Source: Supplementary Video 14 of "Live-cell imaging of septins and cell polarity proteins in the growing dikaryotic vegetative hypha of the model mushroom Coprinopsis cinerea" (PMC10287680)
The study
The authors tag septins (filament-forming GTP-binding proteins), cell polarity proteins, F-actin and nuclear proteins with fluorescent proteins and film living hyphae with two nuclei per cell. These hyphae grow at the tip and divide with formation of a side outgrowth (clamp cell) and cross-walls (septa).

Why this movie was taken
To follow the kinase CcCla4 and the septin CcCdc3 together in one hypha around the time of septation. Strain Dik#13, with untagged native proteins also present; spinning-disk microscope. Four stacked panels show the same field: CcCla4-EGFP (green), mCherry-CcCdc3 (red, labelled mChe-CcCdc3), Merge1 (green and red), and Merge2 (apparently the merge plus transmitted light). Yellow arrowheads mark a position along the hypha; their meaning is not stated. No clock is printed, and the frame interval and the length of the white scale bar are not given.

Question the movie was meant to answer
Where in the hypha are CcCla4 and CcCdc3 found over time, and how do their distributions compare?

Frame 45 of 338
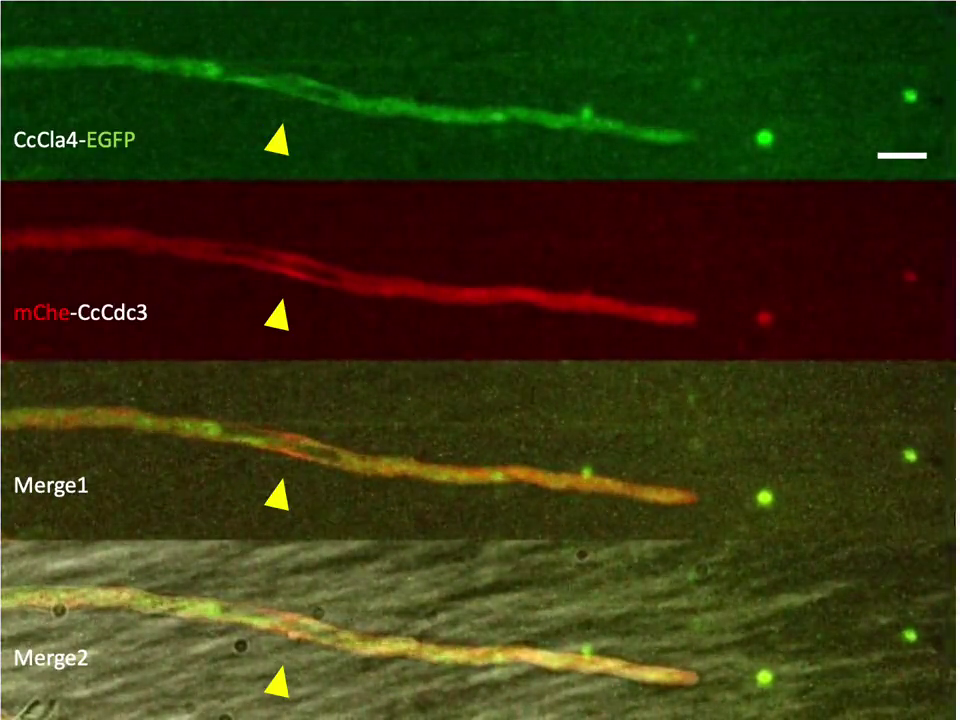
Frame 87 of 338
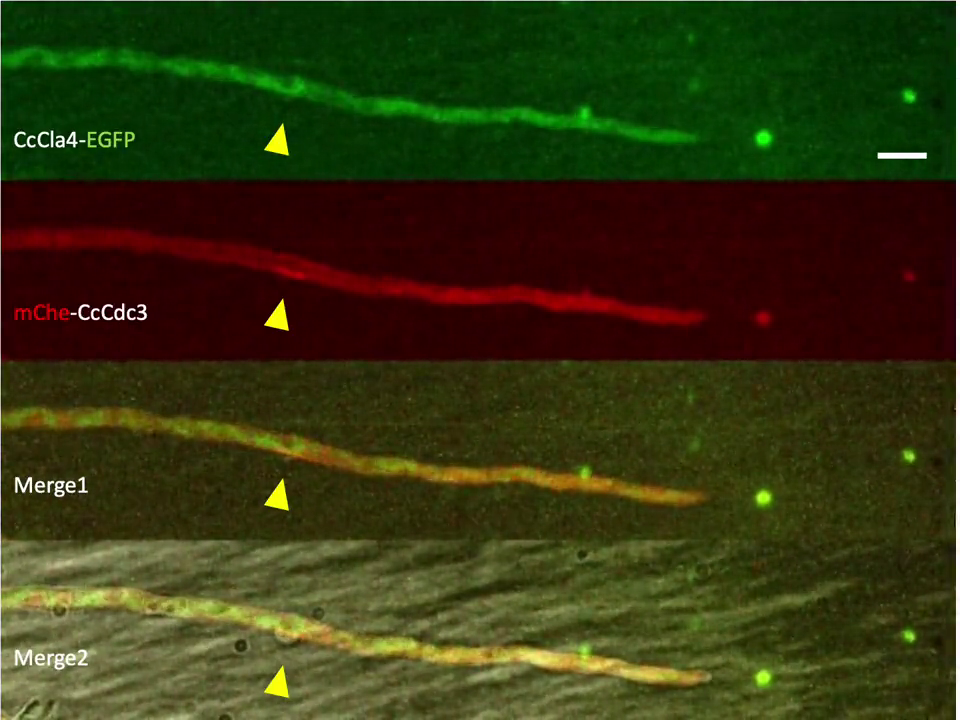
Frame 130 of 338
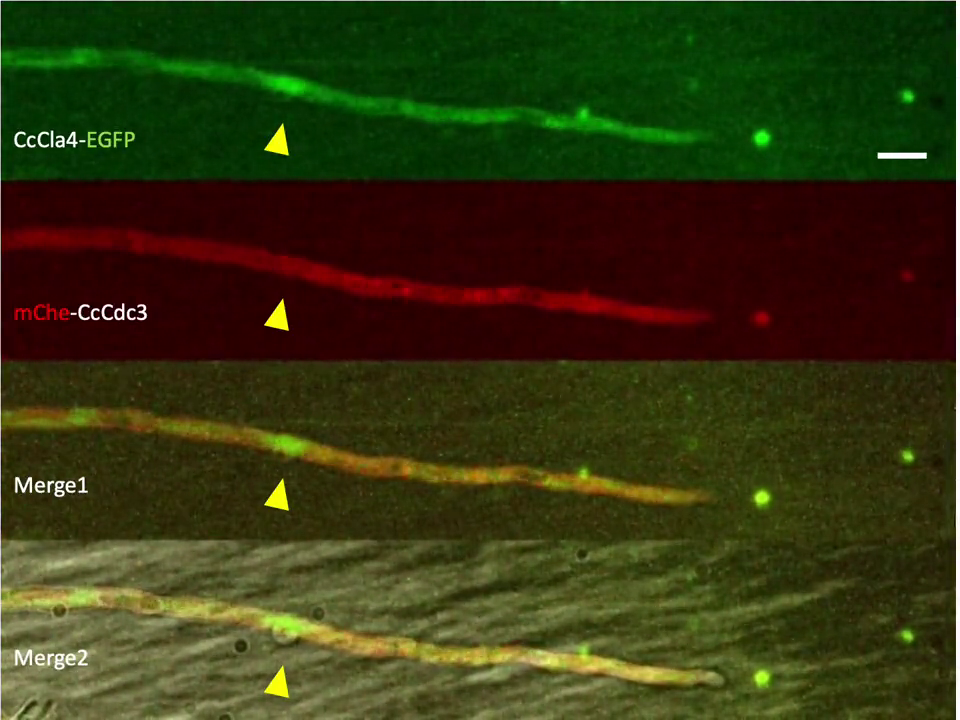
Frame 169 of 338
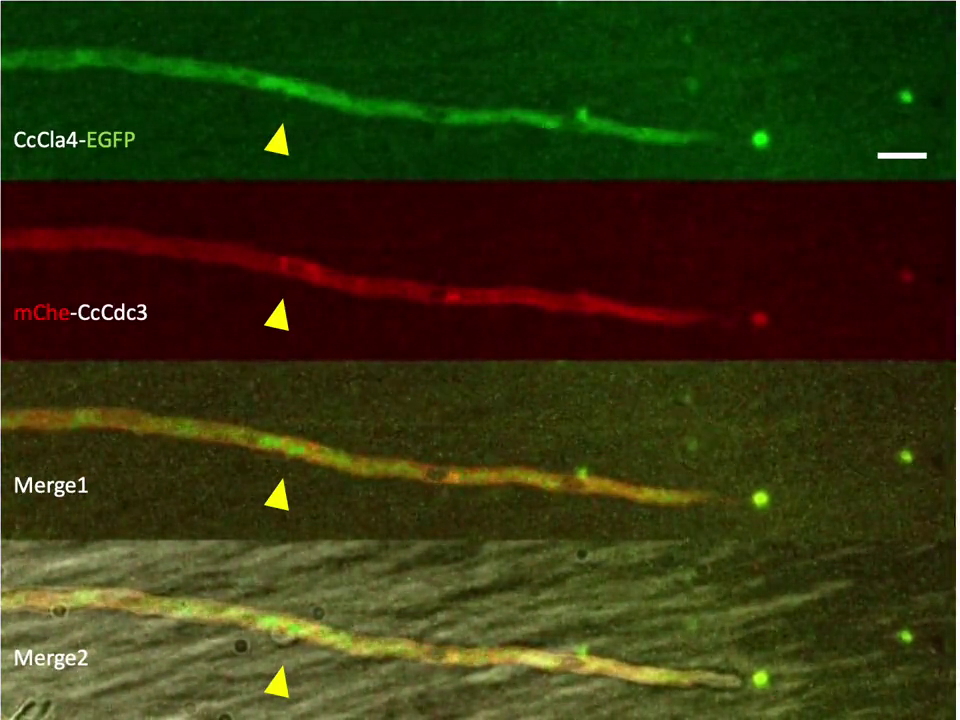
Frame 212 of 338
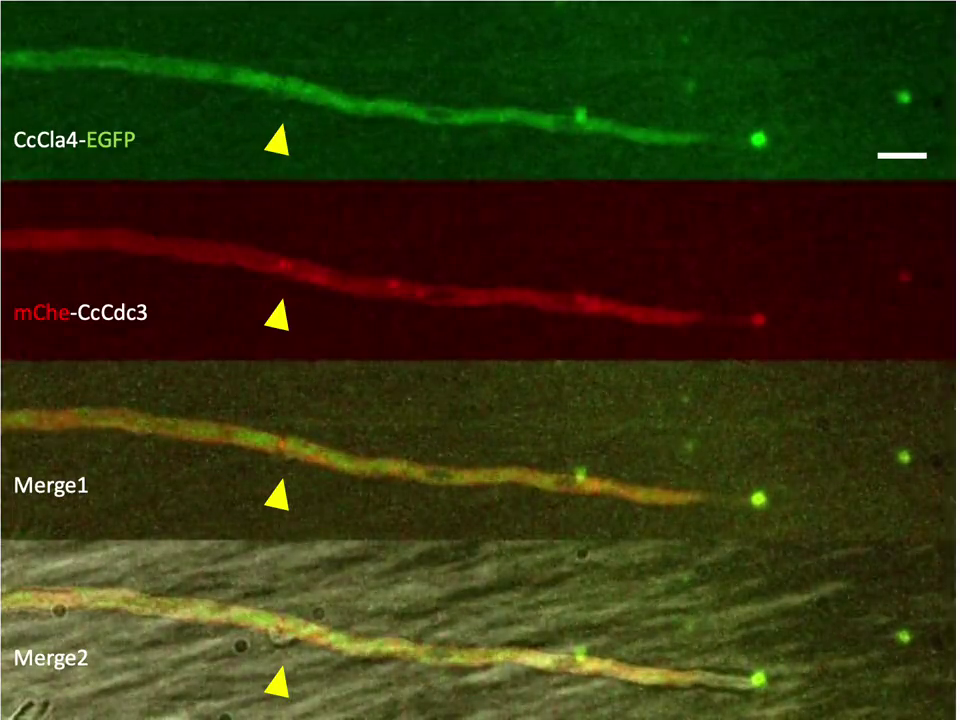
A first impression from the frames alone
A transient CcCla4 patch marks the future septation site about 10 minutes before the CcCdc3 band, and CcCdc3 does not join it. Seen: CcCla4 gathers abruptly at about frame 101 into a compact patch, roughly twice as bright as the tube nearby, while CcCdc3 there stays smooth. The patch loosens after about frame 135, and a CcCdc3 transverse band appears by about frame 165. Known: in budding yeast, Cla4 helps organise septins at the division site. Inference: CcCla4 may prepare the cortex and leave as the septin assembles, or it may gather around the dividing nuclei or spindles. The handover in time, rather than co-residence, is the notable part.

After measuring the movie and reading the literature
Kinase patch briefly precedes the cross-wall septin ring
In this one filmed hypha, tagged Cla4 kinase gathers for several minutes at the future cross-wall around the time the nuclei divide and spreads out as a septin ring appears, a sequence the source paper already shows and discusses.

What cannot be tested comes first: there is no kinase inhibition, free-EGFP control, nuclear or organelle marker, or z-stack here, so the cause and function of the patch stay open.

Mushroom hyphae divide two nuclei together, then wall off the new tip cell with a cross-wall built on a septin ring. The first reader saw the kinase CcCla4 gather at the future cross-wall before the septin CcCdc3 does. That is real in this hypha (1 of 1 event) and already published, with this movie cited.

Green at the clamp base about doubles between frames 98 and 108 while the nearby tube dims, so the patch reaches 3.9 times its flanks at frame 115. Total green along the tube hardly changes, which suggests redistribution, although green also rises farther away and the local losses exceed the patch gain. Red in the patch falls from 79 to 55, excluding a focus or thickness effect and showing that CcCdc3 is locally lost. The septin band is above three SD from frame 146 and then shrinks to a dot. With 20 s acquisition the lead is about 8-9.5 min.

Several measurements go against a clean handover or an essential role. Green is still about 1.5-1.7 times its flanks when the band forms and its dip in the ring plane is slight. Both septations in Movie 13, one hypha of another strain, made rings without a broad patch (0 of 2). Counting the paper's Fig. 5f-j stills, the patch appears in 2 of 4 events, split exactly by strain.

The patch begins after the dark nuclear shapes vanish and before dark tracks leave, which suits septum preparation or mitosis. A third possibility is organelles clustering at the division plane: green here is mottled and Fig. 5f-j looks granular. Against it, the Movie 13 clamp that became more granular in bright field had no patch, and bead traces before onset do not converge on the site.

The paper says CcCla4 is 'occasionally' seen around the future septum, that septins assemble 'immediately after', shows it in Fig. 5f-j, draws it in Fig. 6e, and discusses septum preparation and mitosis. It credits the early-role idea to Ashbya work I could not open. What is left is measurement on one hypha: fold change, lead time, local septin loss and gradual overlap. The deciding experiment is CcCla4-EGFP with an organelle marker beside free EGFP, aligned to mitosis, in many hyphae of both strains.

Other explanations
1. Mitosis or spindle midzone (~25%), the paper's own alternative. For: starts between loss of the dark nuclei and departure of the tracks. Against: stays compact ~3-4 min and raised ~10 min after the tracks leave; absent in 2 of 2 Movie 13 mitoses; no spindle marker.
2. Organelle clustering (mitochondria, ER, granules) carrying the signal, possibly partly autofluorescence (~30%). For: green is mottled (CV 0.10-0.14 on tube segments frames 10-70 against 0.037 in Movie 13), with beads in the tube before onset; Fig. 5f-j looks granular. Bright-field granularity at the first Movie 13 clamp rises ~15-20% after mitosis. Against: that same clamp had no CcCla4 patch; the control segment also rose in some frames; beads were not tracked and the kymograph traces at ~78-96 diverge from the site, so I withdraw my earlier statement that they move towards it. CV was not matched for scale or brightness. No organelle marker.
3. Focus, thickness, saturation or duplicated frames (<5%): red falls as green rises, no clipping, ~37 distinct images from 102 to 180.
Unassigned: ~5-10%.

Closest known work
Nearest opened: PMC10287680, the source. Same finding, same movie, plus stills of what appears to be a second hypha. Left as new: only measurements on one hypha.
A. gossypii AgCla4 (source's ref. 30): not found in search a check, not opened. As the source describes it, mutants cannot form septa and AgCla4 may act early in establishing the site.
PMC7554666 (C. albicans, opened by keyword): Cla4 involved in septin ring assembly; passages read show no transient patch.
PMC4916205 (A. fumigatus, opened by keyword): cla4 deletion causes hyperseptation; reviews Cla4 phosphorylating yeast septins.
PMC3098242, PMC2946335, PMC7999842 (Ustilago): search openings only, none mentions such a patch.

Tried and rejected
First kymograph: red ran through the yellow arrowhead; those values were discarded and the line refitted. Its 'saturated pixels' count is constant, taken to be the static arrowhead. Movie 13 negative: the same kind of ratio detects clamp-tip and peg spots there (1.25-1.47), so a patch of 3.9 would show, but window and scale were not matched and it is one hypha of another strain. Tip-dome check: uninformative, tip leaves focus. Corrected from the first draft: bead direction, fold rise, image counts, lead time.

